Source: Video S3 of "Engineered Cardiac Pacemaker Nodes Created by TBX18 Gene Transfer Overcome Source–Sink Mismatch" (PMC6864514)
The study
The authors make 3D spheroids (about 1000 cells each) from neonatal rat ventricular myocytes transduced with adenovirus carrying either GFP (control) or the transcription factor TBX18 (plus ZsGreen), and study their spontaneous activity alone and with ordinary ventricular myocytes.

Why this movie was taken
It belongs to a set of four comparing GFP and TBX18 spheroids, each alone or cocultured with a monolayer of nontransduced myocytes. File order and the cells around the central spheroid suggest GFP spheroid plus monolayer, but no label confirms this; the TBX18 coculture is possible. Spheroids were seeded on day 3, myocytes added on day 7, and imaging done on day 9. Single grey panel: Rhod-2 AM, a calcium dye, brighter when intracellular calcium rises. Numbered circles 1 to 6 are regions chosen for measurement. Recorded at 67 frames per second; the file may contain repeated frames, and no clock is printed. Scale bar probably 100 µm (from the matching figure).

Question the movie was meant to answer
How does calcium change over time in different regions of the culture, and how do the regions compare in timing?

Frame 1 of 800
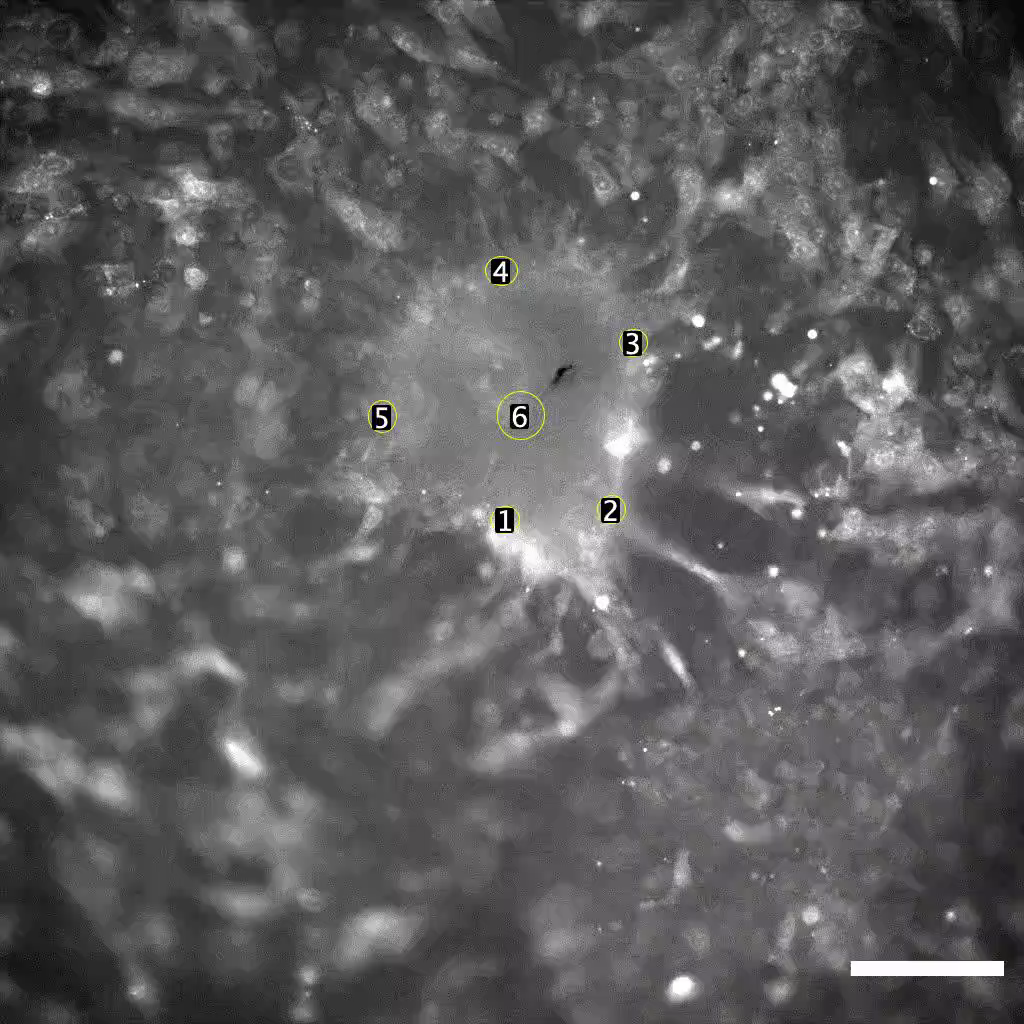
A spheroid of roughly 1000 neonatal rat ventricular myocytes has settled onto a sheet of nontransduced myocytes and is attached to it by processes or elongated cells that fan out from its edge, most clearly near regions 1 and 2. These bridges could carry current if gap junctions form along them, but the dye cannot show junctions. In cardiac myocytes generally, an action potential opens L-type calcium channels, the entering calcium triggers ryanodine receptors to release more from the sarcoplasmic reticulum, and SERCA and the sodium-calcium exchanger then clear it. Coupled cells pass the excitation on, so the order in which Rhod-2 rises reveals where a beat starts. Regions 1 to 5 sample the spheroid's rim and 6 its core, testing whether spheroid and sheet fire together and which leads. A TBX18 spheroid would be expected to act as pacemaker; a GFP one, the likelier identity here, need not.

At this moment no region shows a recognisable wavefront: the spheroid is evenly moderate, and the surrounding myocytes differ cell by cell. The brightest rim patches and rounded bodies probably reflect thickness, dye loading or calcium-overloaded, dying cells. The culture may be between beats, but one frame cannot separate resting calcium from a synchronous transient.

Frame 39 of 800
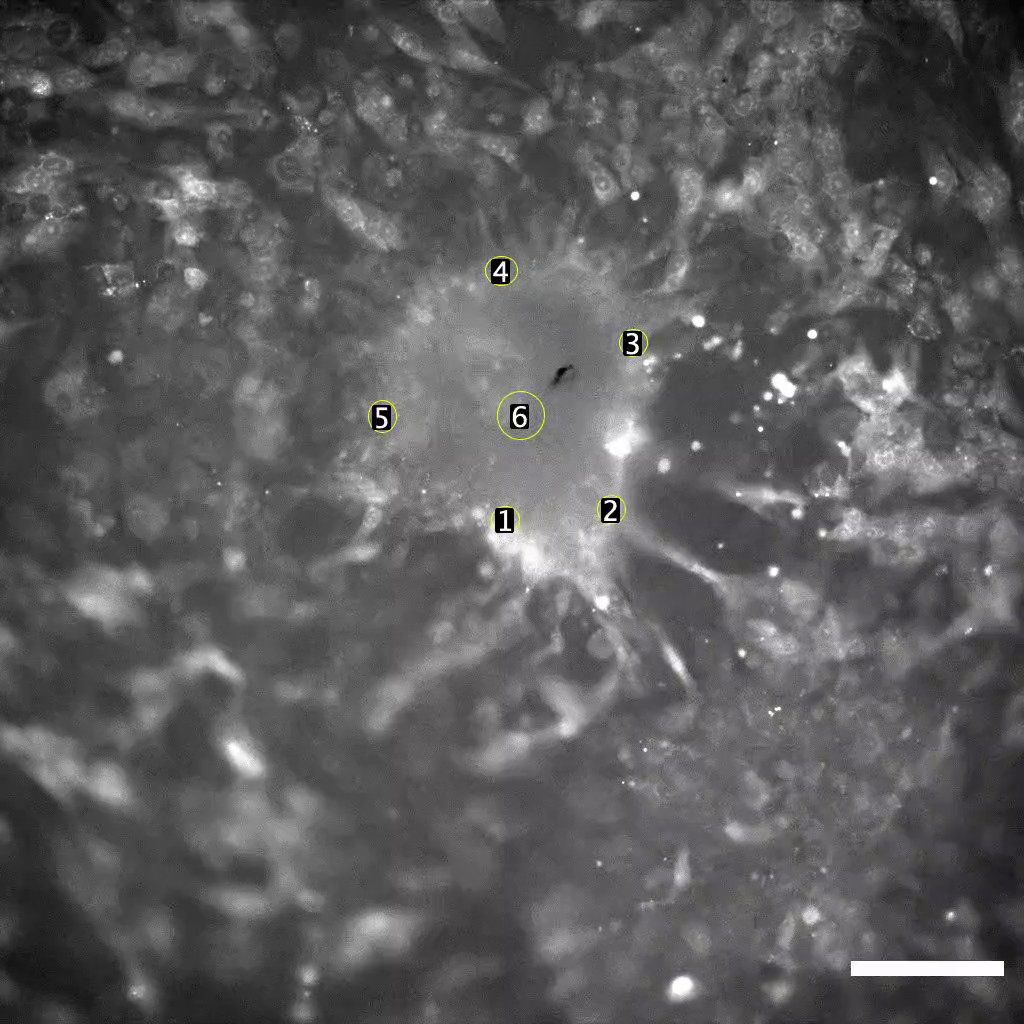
The culture appears to be at rest: neither the spheroid nor the surrounding myocytes fire a visible calcium transient over this interval. Rhod-2 stays nearly steady in the rim regions, the core and the bridging cells near region 2, with no wavefront and no clear twitch pulling on the bridges. The slight sharpening of cell outlines is probably video compression.

At 67 frames per second this spans at most about 0.6 s, less if frames are repeated. In neonatal rat myocytes generally, a transient rises within tens of milliseconds and decays over a few hundred, so a synchronous transient in the first frame should have faded visibly by now. The steady signal therefore favours diastole, with SERCA and the sodium-calcium exchanger probably holding cytosolic calcium low. The persistently bright rim patches and rounded bodies likewise fit thickness, dye loading or sustained overload better than beating. No pacemaker or firing order can be assigned yet, and a pause this short cannot distinguish GFP from TBX18.

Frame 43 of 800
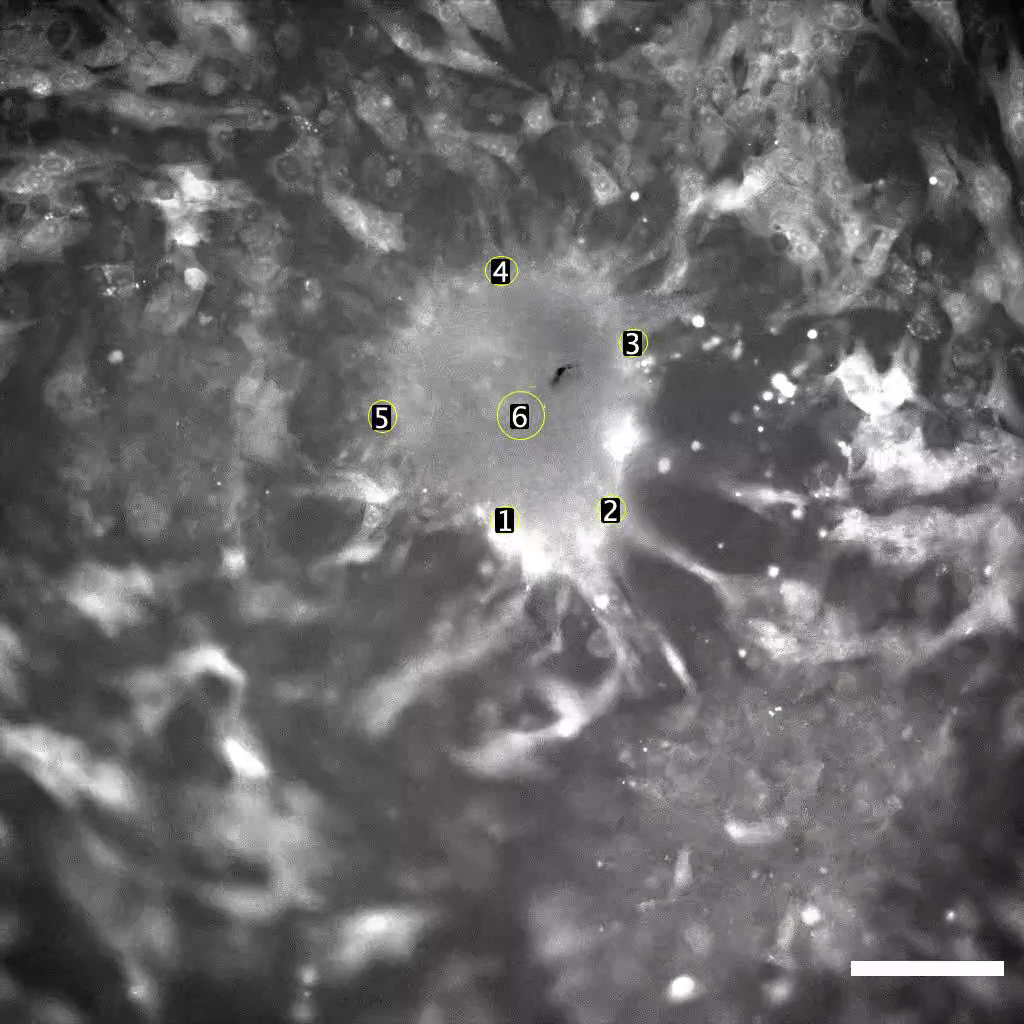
The culture now fires a calcium transient, and the surrounding myocytes lead it. At frame 41, Rhod-2 has already reached about a fifth to over half of its peak in the sheet across the gap facing regions 2 and 3, in the myocytes past region 3 and in the sheet beyond the bridges near region 2. The spheroid and the sheet beyond region 1 are still at rest. Two frames later (30 ms, or less if frames repeat) the rim, core and far sheet have all passed half of their own peak, and the core is no later than the rim. This speed fits electrical spread triggering ryanodine-receptor release in each cell, rather than calcium diffusing between cells.

The spheroid is therefore probably being driven, as expected for GFP, although the beat may begin outside the field. Row-by-row camera readout probably exaggerates the lead in parts of the sheet, but cells level with the spheroid lead too. The rounded bodies stay nearly steady. The sheet beyond the bridges brightens by only about 15 to 40%, yet it is active and early, so it contains coupled myocytes. The bright rim patches near region 1 also brighten, so they include active cells, not just overloaded ones as suggested earlier.

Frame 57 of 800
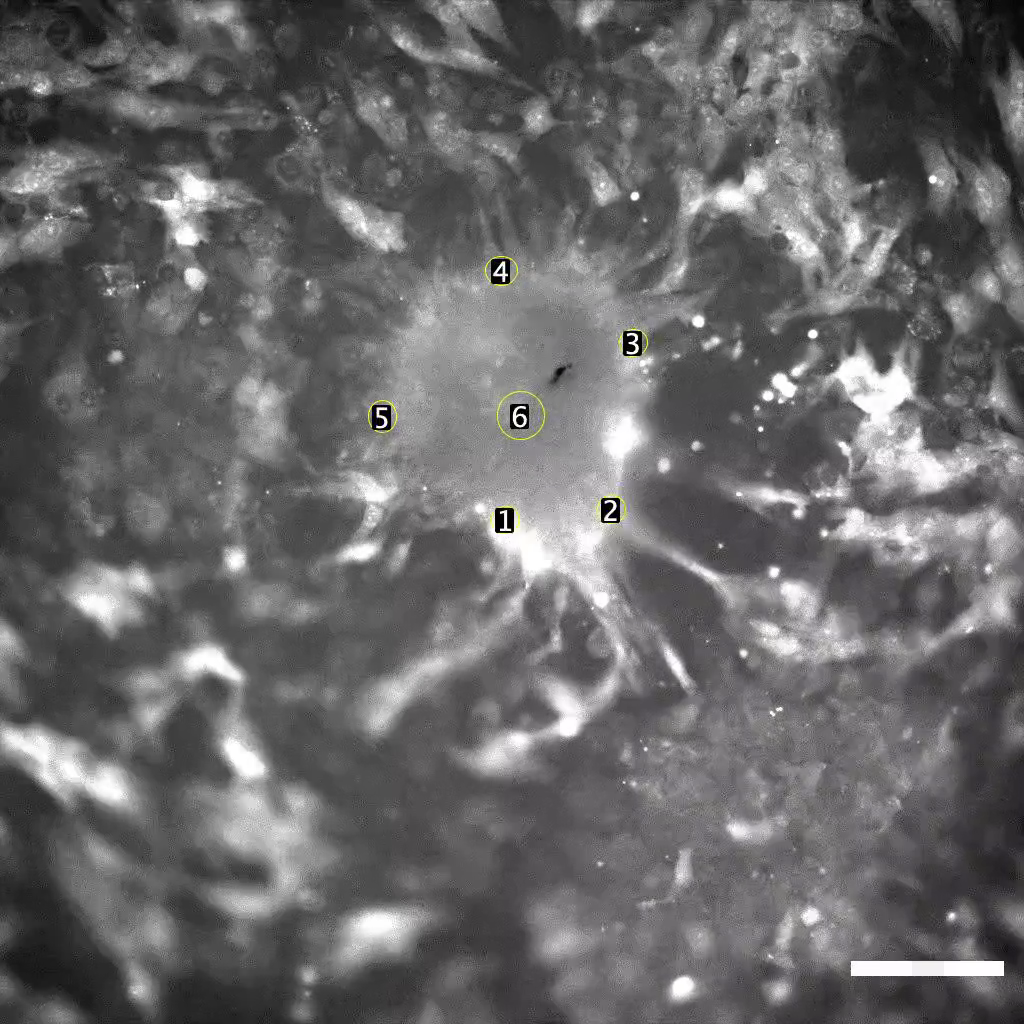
The transient passes through its peak and starts to decline while the myocytes contract. Rhod-2 peaks first in the spheroid, within a few frames, and its core and rim regions have lost roughly a third to a half of their rise by the end. The sheet facing regions 2 and 3 has lost only about a fifth to a third. The sheet beyond region 1 climbs for several more frames and has barely begun to fall. That far side began rising together with the spheroid, so its late peak is better explained by slower calcium release and removal in those cells than by late excitation.

The spheroid's bright edge near region 1, the bridges and the cleft near the core are pulled by up to about a micrometre, most strongly near the calcium peak, so calcium binding to troponin is probably driving a twitch. Some local brightness change may therefore be motion. The whole interval lasts at most 0.2 s. The decline is slower than the rise, as expected when SERCA and the sodium-calcium exchanger have to pump calcium out of the cytosol.

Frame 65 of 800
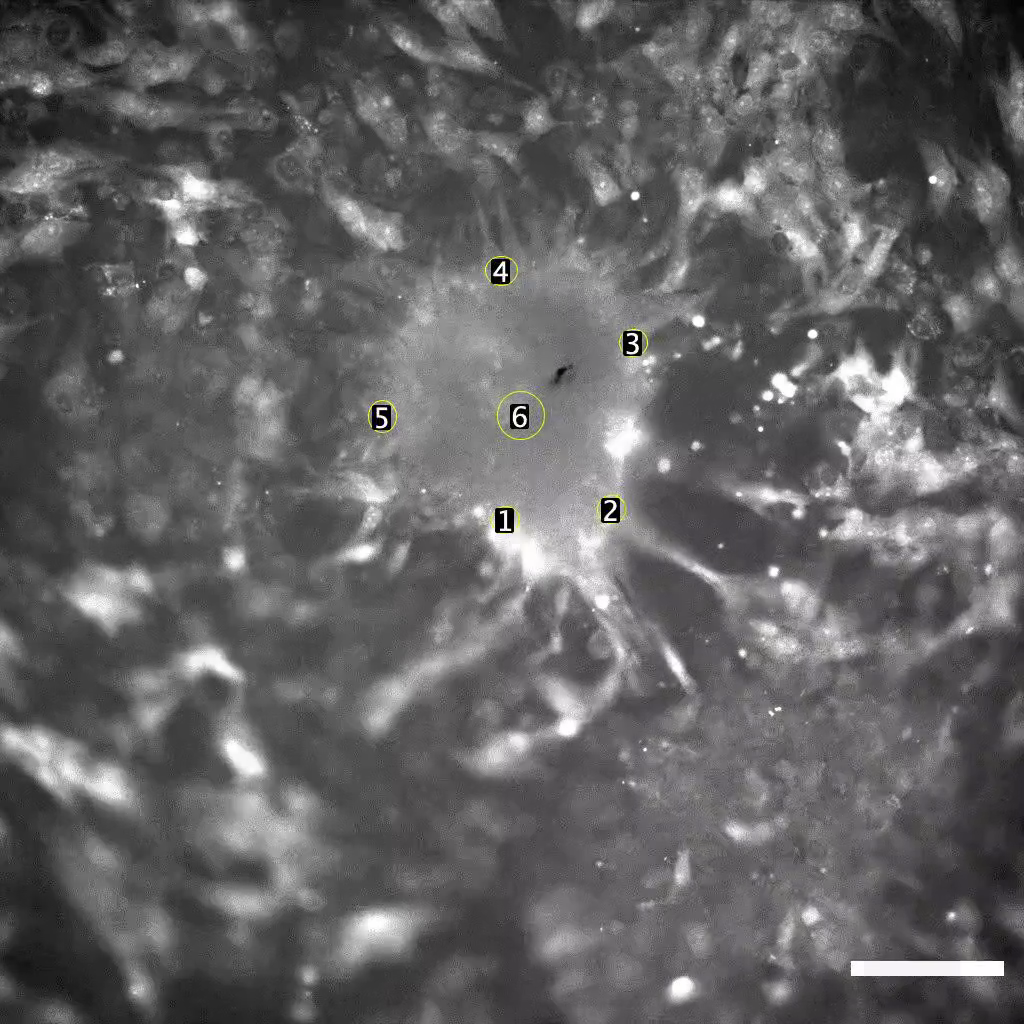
The myocytes are now clearing the calcium they released and relaxing, with the spheroid furthest ahead. Its core and regions 2 to 4 fall from about half to roughly a tenth of their transient, because they peaked and began to recover first. The sheet facing regions 2 and 3 drops from about four fifths to a little under half, which looks largest by eye because the very bright cell across the gap has the most signal to lose. The sheet beyond region 1 is still a little above half. Recovery therefore does not follow the order of activation: the sheet fired before the spheroid but clears after it, so clearance speed probably differs between the two tissues.

The fall is gradual over at most about 0.12 s and unfinished in the sheet, fitting SERCA refilling the sarcoplasmic reticulum while the sodium-calcium exchanger exports the rest. The edge near region 1, the cleft and the sheet beyond the bridges move most of the way back to their resting positions, as expected when calcium leaves troponin. Rounded bodies in the gap hold their brightness and are probably debris or dead cells.

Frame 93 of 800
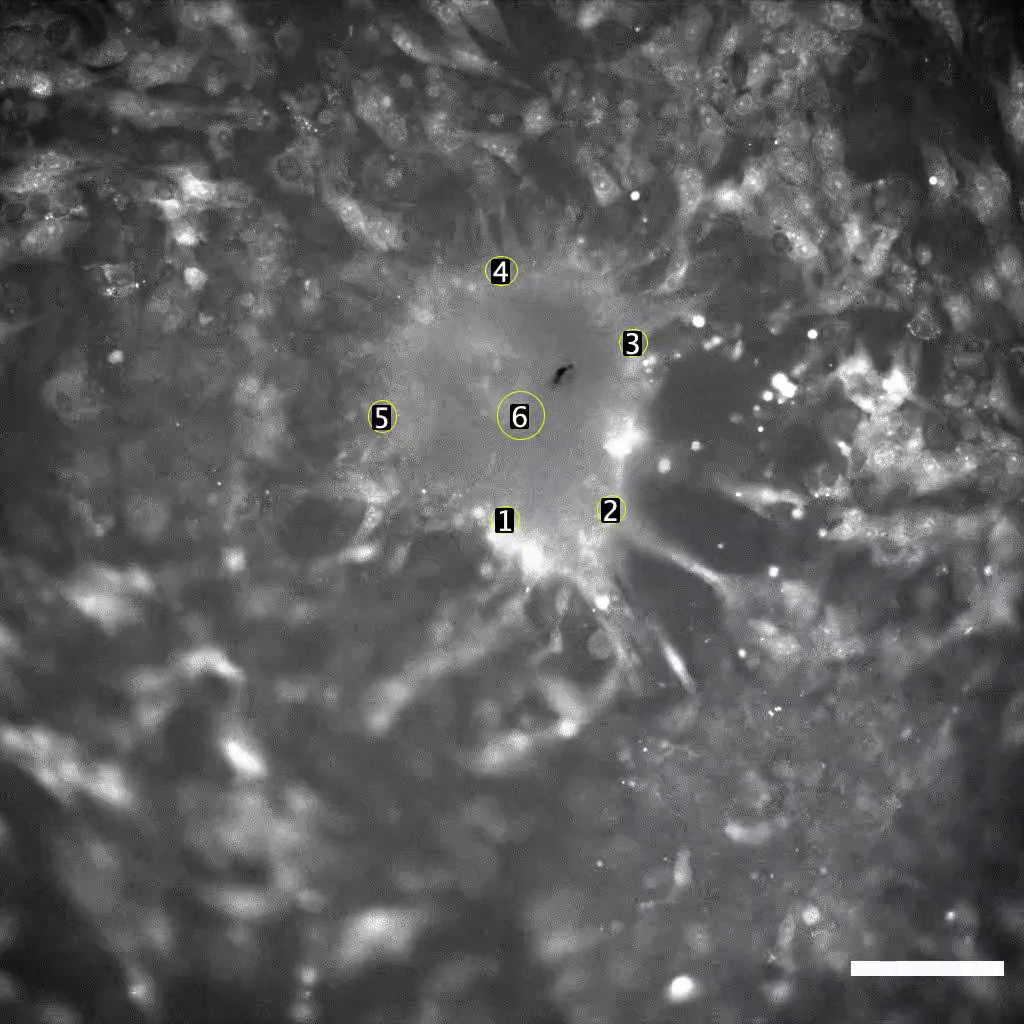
The myocytes are finishing calcium clearance and the culture is heading back to diastole. Rhod-2 falls by similar amounts in the sheet beyond region 1 and in the early-firing sheet facing regions 2 and 3, steadily at first and then more slowly, with no new upstroke anywhere. By the end the far sheet keeps about a fifth of its transient and the early sheet about a tenth. Most of the spheroid changes less because it had largely recovered already, although its bright patch beside region 1 still holds about a third. The spheroid body thus recovers first and the far sheet last.

The slowing fall fits SERCA and the sodium-calcium exchanger having less cytosolic calcium to remove as rest approaches. Grainy and rounded detail now stands out inside many sheet cells, probably Rhod-2 held in mitochondria or nuclei, though less blur from relaxing cells could contribute. The interval lasts at most about 0.42 s. The spheroid starts no beat of its own here, but a pause this short cannot show whether it could.

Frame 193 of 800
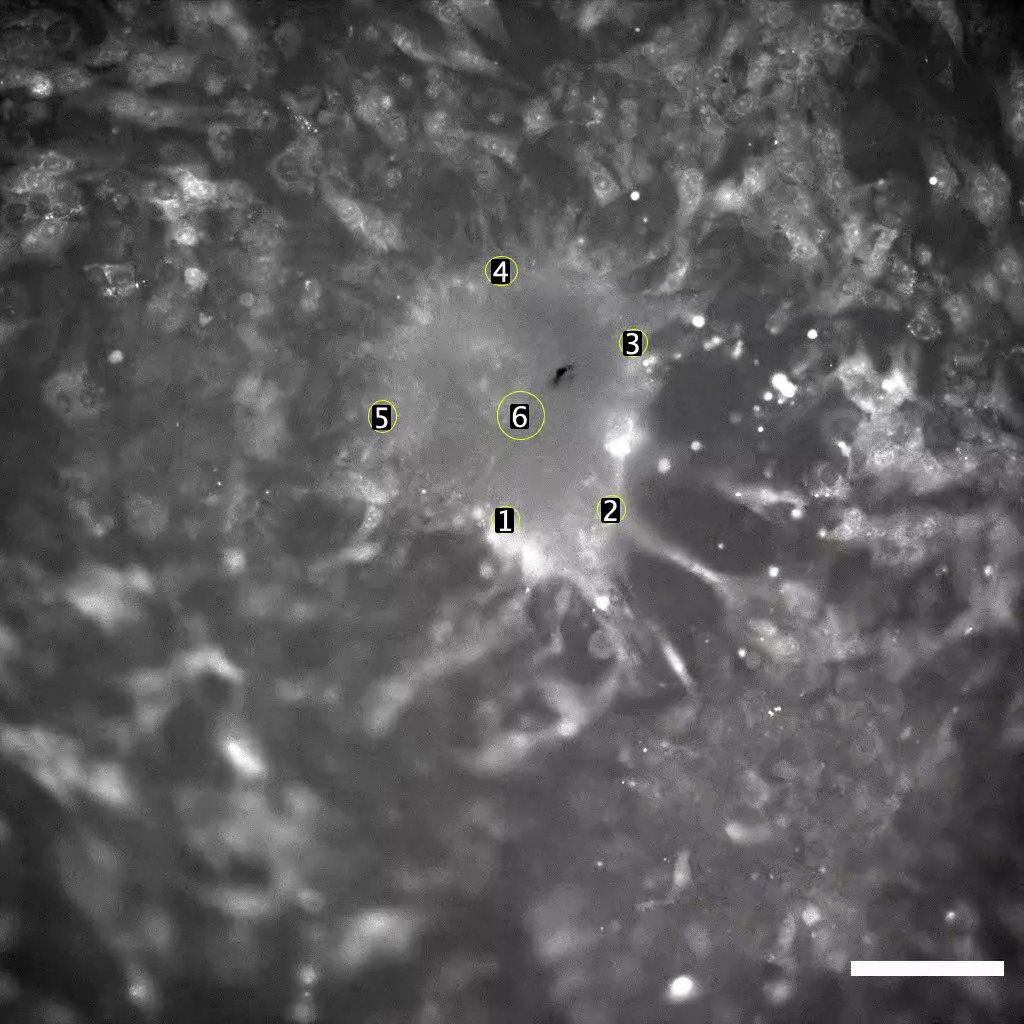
The culture settles into diastole and stays there, with no new calcium transient in the spheroid or the sheet. Rhod-2 loses the last tenth to quarter of its transient in both the early- and late-firing sheet, in the bridges and in the bright patch beside region 1, mostly early in the interval, then stays nearly level. The rest of the spheroid hardly changes, having recovered already. This residual fall is probably the tail of clearance, with SERCA and the sodium-calcium exchanger now roughly balancing calcium leak and entry. The cells that remain bright therefore probably differ in dye loading, thickness or resting calcium rather than in beat timing.

This pause lasts at most about 1.5 s, longer than the transient itself, so the sarcoplasmic reticulum probably has time to refill and the calcium channels to recover. The rest is therefore more likely a wait for the next trigger than refractoriness. The spheroid does not fill the pause with a beat of its own, which is consistent with a driven GFP spheroid, but a slow TBX18 pacemaker could also be silent this long.

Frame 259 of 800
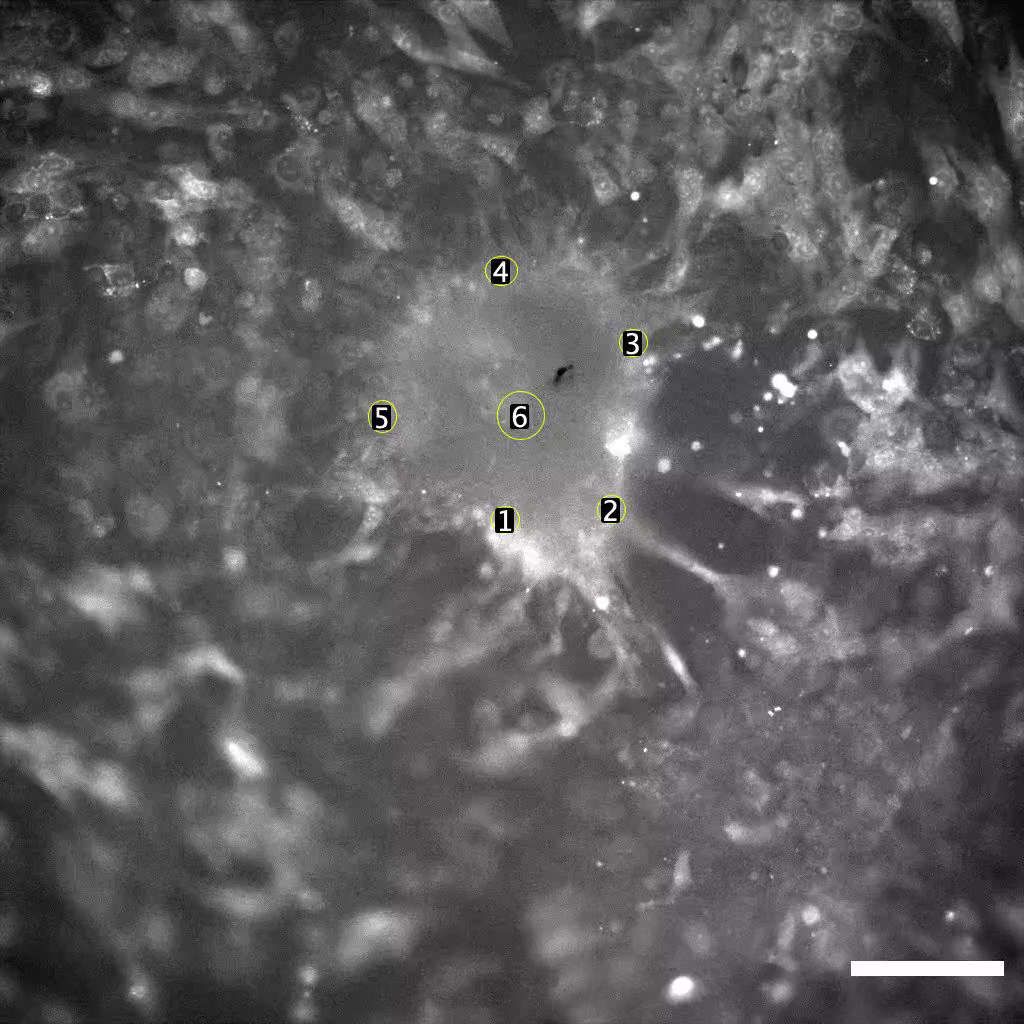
The culture stays in diastole until the very last frame, when the sheet begins its next transient. Rhod-2 holds level through frame 257 in the rim, the core, the bridges and both the early- and late-firing sheet, and no twitch pulls on the bridging cells. At frame 259 it has started up in the very bright cell facing regions 2 and 3 and in the myocytes past region 3, to about a tenth to a fifth of the coming peak in those cells, while the spheroid and the sheet beyond region 1 have not moved. The finer grain late in the interval is probably compression, not calcium sparks.

This foot comes about 218 frames after the first upstroke, at most 3.3 s, so the culture beats roughly 18 times per minute, or faster if frames are repeated. No slow rise precedes it in any region, although Rhod-2 reports calcium, not voltage, and small local releases beneath the membrane would probably be lost at this magnification. Quiet myocytes are probably held near rest by inward-rectifier potassium current. The sheet again moves before the spheroid, which favours a driven spheroid but does not show where the beat starts.

